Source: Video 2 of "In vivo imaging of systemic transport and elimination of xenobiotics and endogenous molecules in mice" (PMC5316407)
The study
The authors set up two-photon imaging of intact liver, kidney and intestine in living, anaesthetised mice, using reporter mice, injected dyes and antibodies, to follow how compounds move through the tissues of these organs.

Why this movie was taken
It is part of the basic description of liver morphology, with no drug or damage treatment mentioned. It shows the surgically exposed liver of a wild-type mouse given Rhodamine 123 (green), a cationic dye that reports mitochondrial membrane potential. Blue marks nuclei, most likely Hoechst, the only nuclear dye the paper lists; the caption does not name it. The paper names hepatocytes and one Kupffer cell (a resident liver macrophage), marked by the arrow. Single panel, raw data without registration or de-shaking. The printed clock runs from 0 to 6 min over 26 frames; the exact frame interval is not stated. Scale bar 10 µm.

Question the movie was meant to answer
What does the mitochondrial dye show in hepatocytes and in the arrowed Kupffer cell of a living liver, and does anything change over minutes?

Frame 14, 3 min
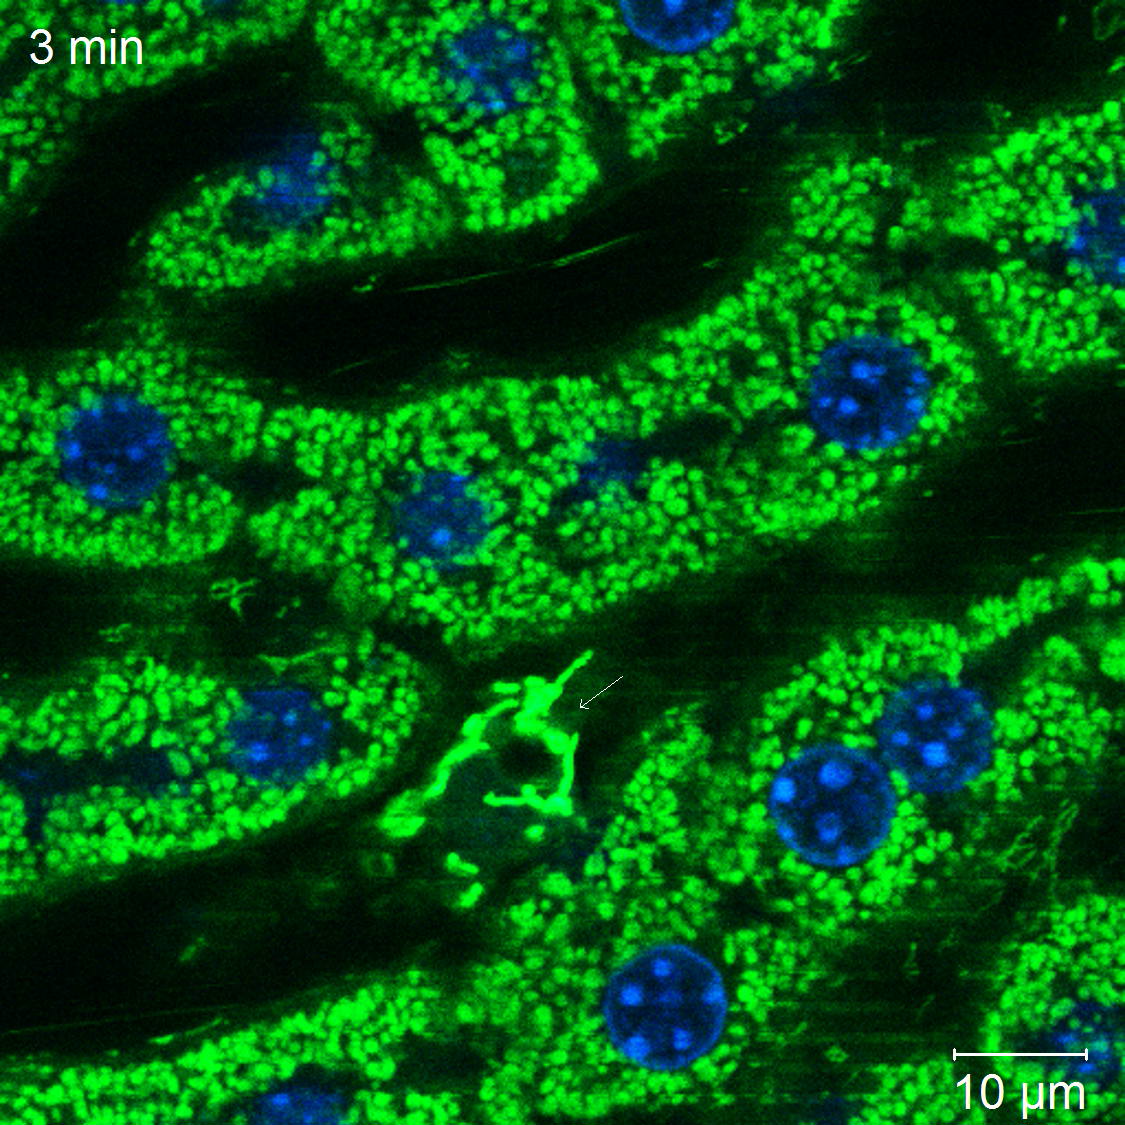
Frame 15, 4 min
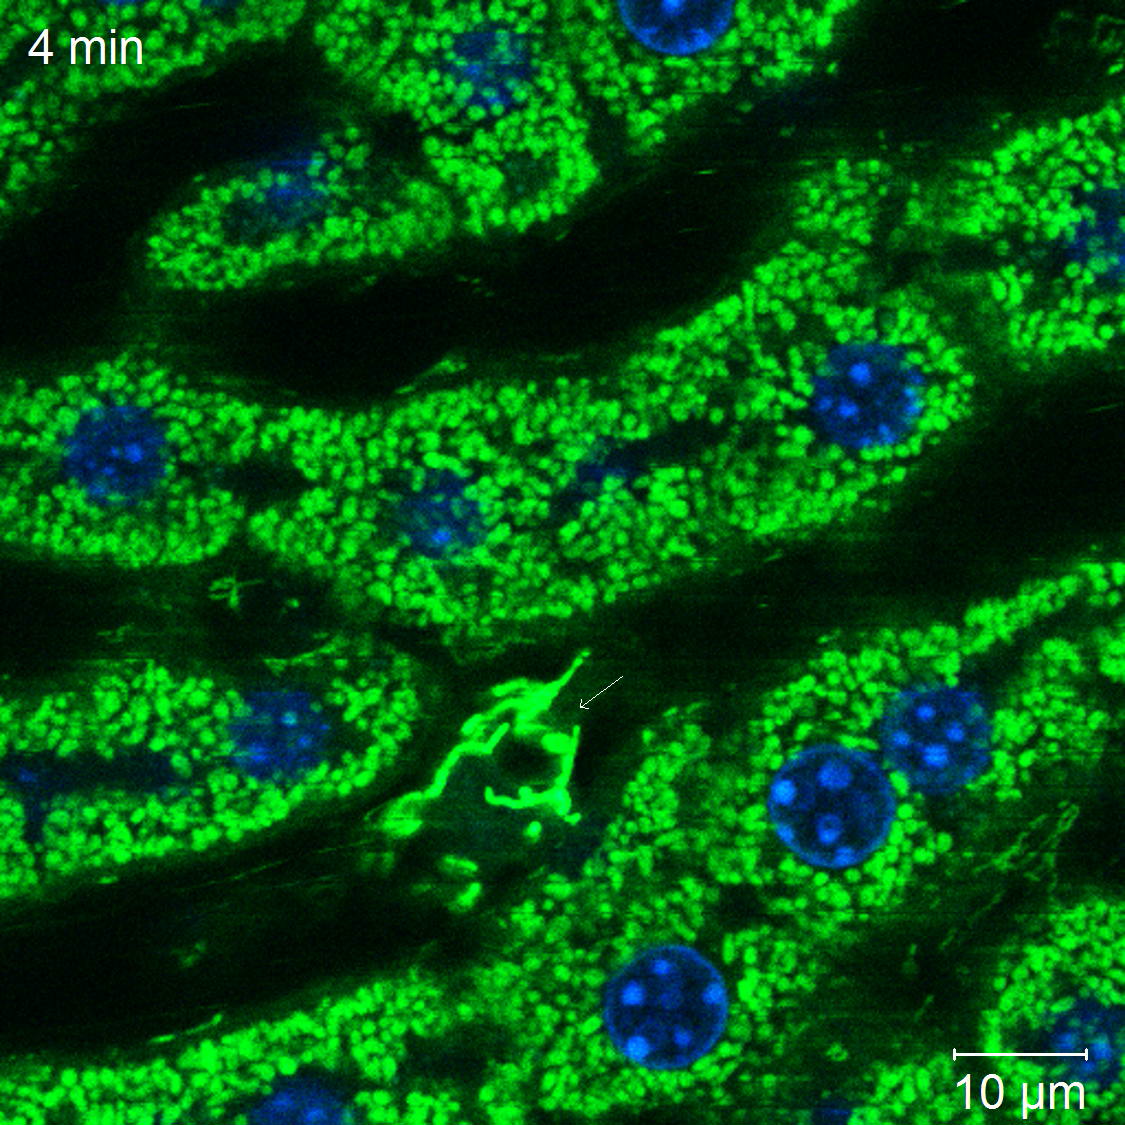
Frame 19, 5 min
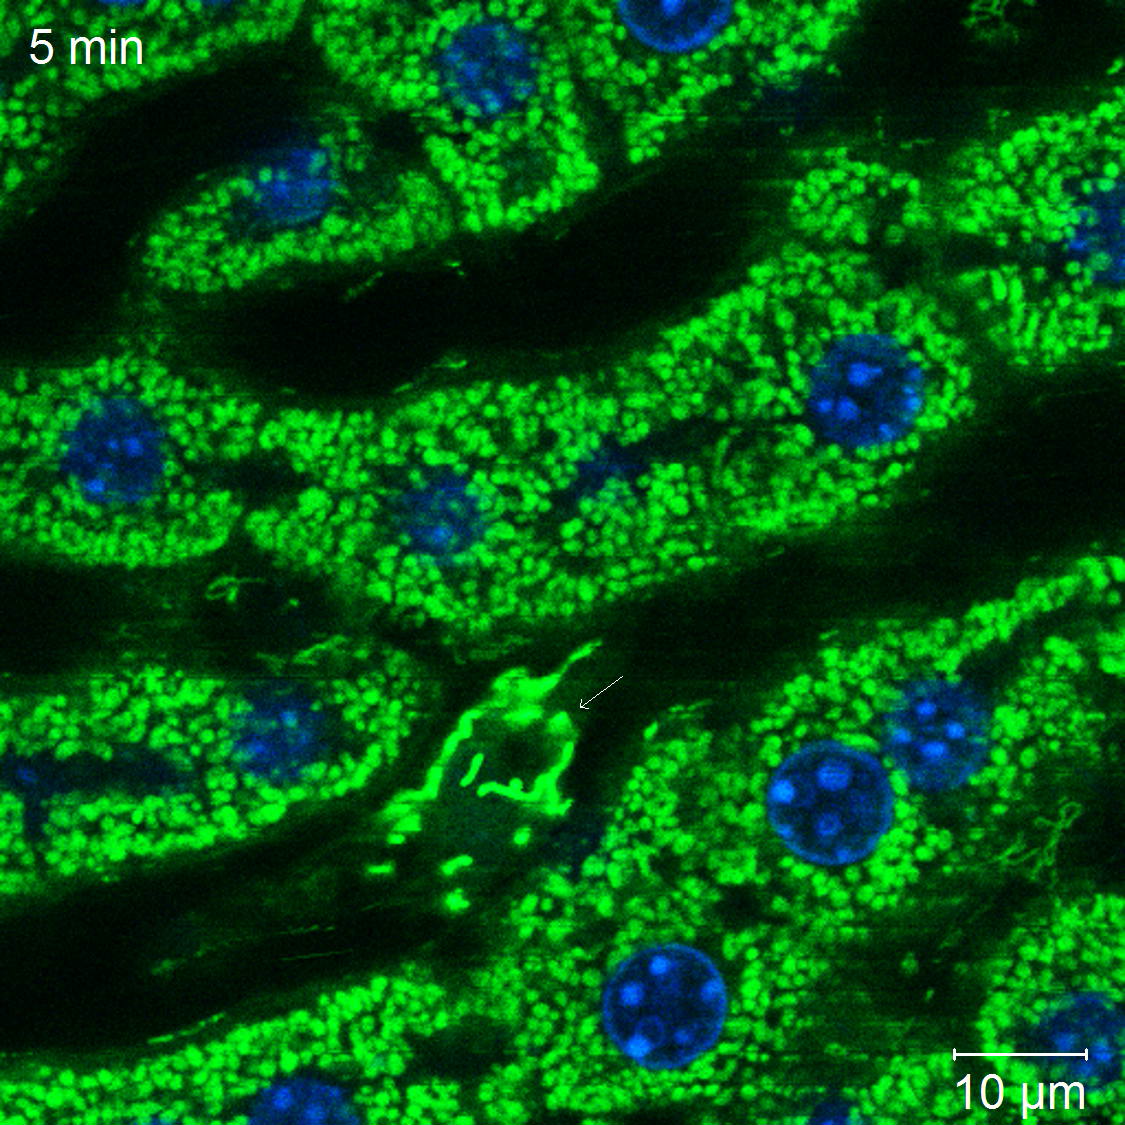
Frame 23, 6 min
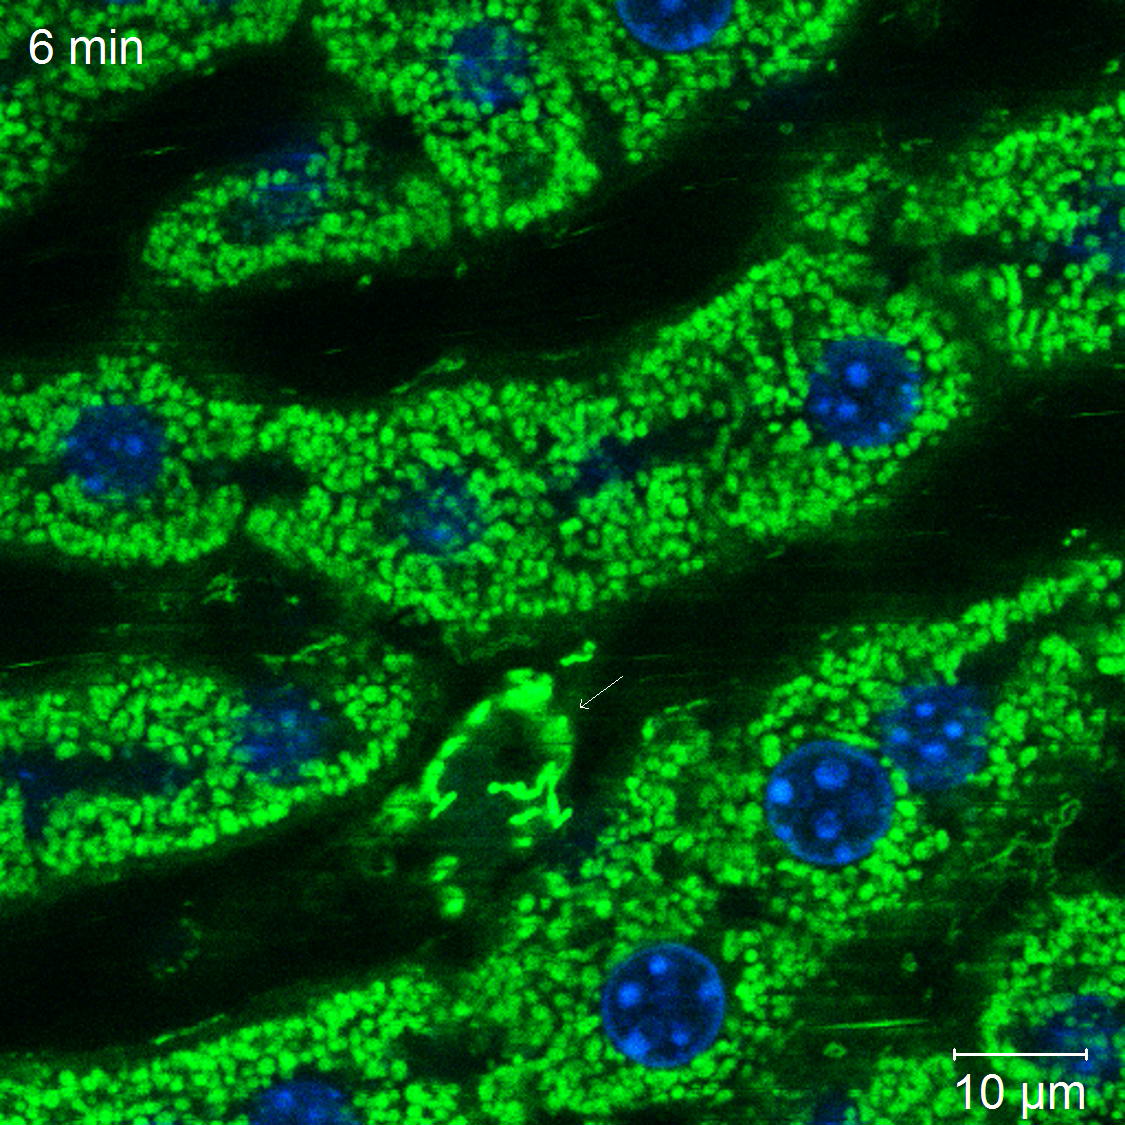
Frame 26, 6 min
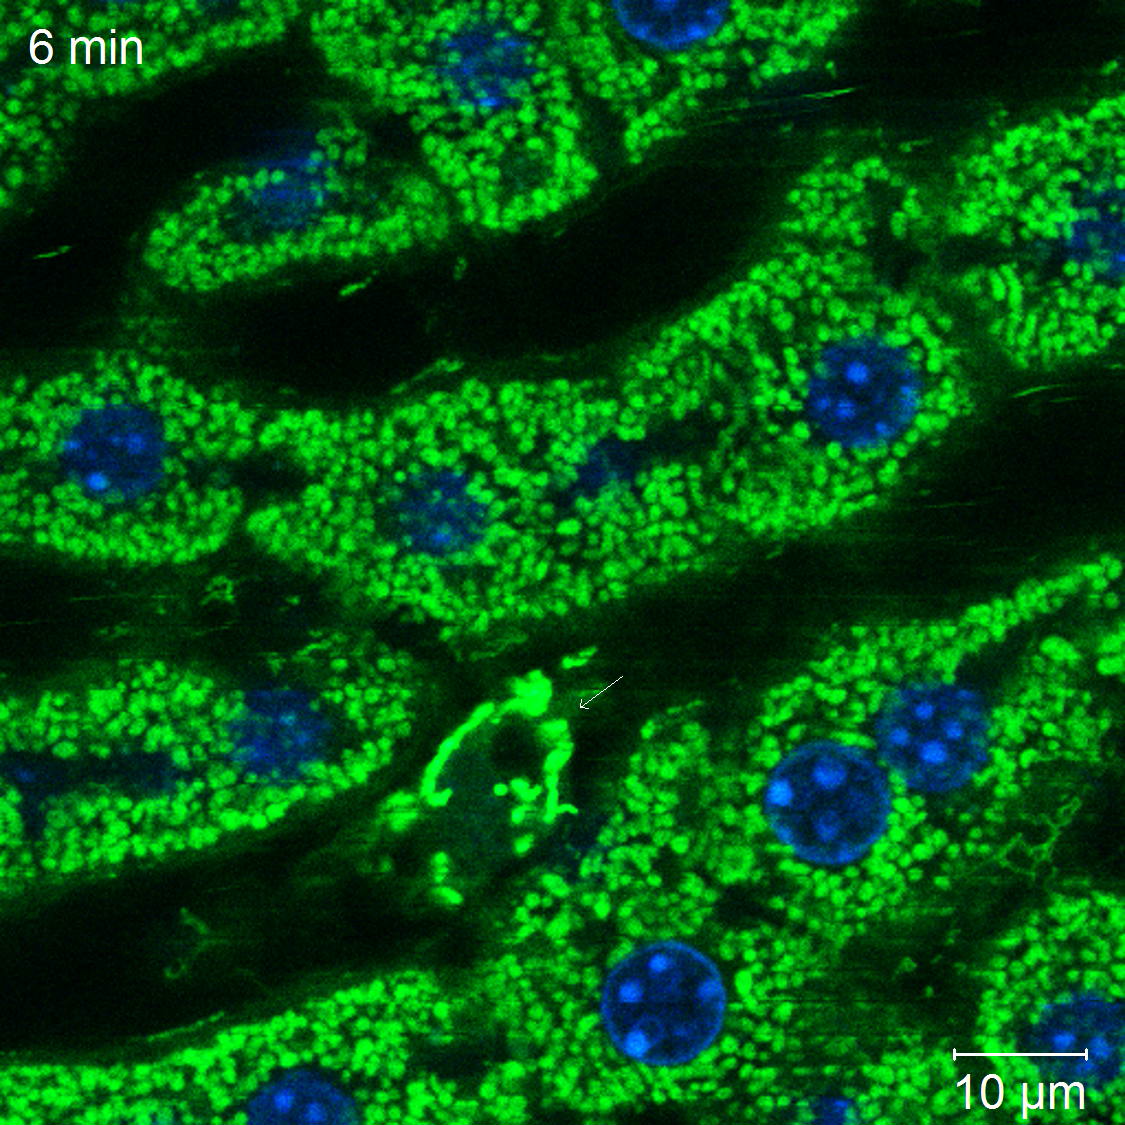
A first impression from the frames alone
A short mitochondrion seems to leave one part of a strand, cross the cell and dock on another part of it. Seen: a spur on the side strand (15-16) becomes a free rod of about 2.5 µm (17), which moves one way, tilts, nearly touches the bent strand end to end (21), separates, and lies against the lower end of the side strand (22-26), where it ends as a hook. Known: fission, transport and fusion can relocate mitochondria. Inference: this may be one such cycle in a living liver macrophage, moving material along the network by a shortcut through the cytoplasm. Passing the nearer strand without lasting contact suggests either selective contact or simple drift. The depth moves, so neither fission nor fusion is proven.

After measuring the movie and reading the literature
Loose mitochondrion crosses part of a liver macrophage
In one Kupffer cell of a living mouse liver, one short rod-shaped mitochondrion travels about 4 µm in just over a minute while swinging from upright to nearly flat and ends up beside another mitochondrial strand, but whether it split off at the start or fused at the end could not be tested.

Whether the rod is truly free, breaks off or fuses could not be tested: there is one plane, about 15 s between frames, clipped green and no matrix marker. What follows is one rod in one Kupffer cell, in one movie.

Kupffer cells are macrophages of the liver's blood channels. This one has long, bright mitochondrial strands around a dark space, unlike the round mitochondria of hepatocytes. The proposal was that a short mitochondrion leaves a strand, crosses the cell and docks elsewhere on it.

The crossing is real. From frame 17 to 22 a rod about 2.8-3 µm long moves 4.2 µm net in roughly 76 s and turns smoothly from 82 to 18 degrees, with nearly constant length and width. Part of this is cell motion: against the dark space or a neighbouring rod, the net is 3.7 or 3.6 µm. These references move 0.7 and 1.1 µm themselves. The steps are straighter than random (p = 0.011-0.031), but there are only five, the rod was chosen because it moved, and the largest step coincides with a change in image texture.

The two ends are weaker. The spur of frame 15 is part of a continuous arch in frame 16; in frame 17 the arch is broken and the rod lies beside its former corner. Breakage fits, but needs a large swing in one interval, and arrival from another depth fits too. In frame 21 the rod almost joins the bent strand, then separates; 8-12% of neighbouring hepatocyte mitochondria look as connected. Afterwards it lies by the side strand, but only 3 of 5 frames show contact above the level that separated objects reach, and in frame 23 it crosses past the strand's end. The final frame shows a hook as bright as a continuous strand. This is contact, intermittent within the record, and not proof of fusion.

I favour one mitochondrion relocating to a contact (about 0.8 for one moving object). A complete break-and-fuse cycle is about 0.1. Its driving force, and any selectivity of contact, are untested. None of four other movies could show it.

The passages, Figs 2 and 3 and legends I read do not report it. The nearest paper opened describes fission followed by fusion within tens of seconds in cultured cells; another warns that passing mitochondria mimic such events. What is left as new is the setting: a single rod followed in a Kupffer cell in a living liver.

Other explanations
1) Transport and intermittent contact without fission or fusion: about 0.45. For: crossing in frame 23, contact level falling back in frame 24. Against: saturated hook in frame 26. 
2) A branch still joined to the network out of plane, swinging: about 0.2. For: single plane, changing depth. Against: both ends visibly free in frames 17-20 and the whole rod translates. It is not excluded. 
3) Different mitochondria passing through the plane: under 0.1 for frames 17-22. Against: constant length and width, smooth angles. For frames 16-17 it remains open, and for 21-22 texture correlation drops to 0.81, just where the largest step (1.62 µm) falls. 
4) Drift or whole-cell motion as the whole explanation: under 0.05; as a part of it, shown: correction lowers the net by about 0.5-0.6 µm. 
5) Motor transport versus passive drag: undecided; p = 0.011-0.031 for directed steps, with selection of the one mover. "Selective contact" is not supported by one event. 
6) Dye or light stress altering the network: possible, no unexposed control; mean green falls from about 86 to 79-80.

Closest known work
Nearest opened: PMC3359327 (passages). Cultured HeLa and MEF; fission followed by fusion ("run and kiss") and fusion followed by fission are common, over tens of seconds. Same: kind of sequence and timing. Differs: cultured cells, matrix-mixing checks. Left as new: one rod followed in a Kupffer cell in a living liver, without proof of fission or fusion.
PMC3986258 (opened, passages): U2OS; warns that passing mitochondria mimic fission/fusion and scores only events lasting at least two frames (10 s). 
PMC9626967 (opened, passages): review; motility, transient fusion, mito-Dendra2 mice. 
PMC7053213 (opened, passages): two-photon imaging of macrophage mitochondria in living mouse ear skin; network shape with activation over days, not single rods over seconds in the passages read. 
PMC12467442 (opened, passages): intravital hepatocyte mitochondria; no Kupffer passage found. 
PMC2771091 (kiss-and-run) could not be opened.

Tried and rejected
"Stays in contact from frame 22": rejected, only 3 of 5 frames exceed levels reached by separated objects. 
Repeated frames, and drift as sole cause. 
Hepatocyte nuclear area as depth gauge: too noisy. 
Hepatocyte mitochondria up to 20 px apart as contact control: 8-12% of pairs reach 190 and 0-1% reach 239; unfair since many do not touch, replaced by objects in the same cell. So the frame 21 near-touch (193) is not proof of joining. 
Automatic bent-strand tip: unreliable when components merge. 
Search for other free rods in this cell, all 26 frames: only the mover and a lower neighbour recur over successive frames of the event; other hits are strand or hepatocyte pieces or isolated and were not linked into tracks, so no rate is given. 
TMRE movie: no comparable cell.

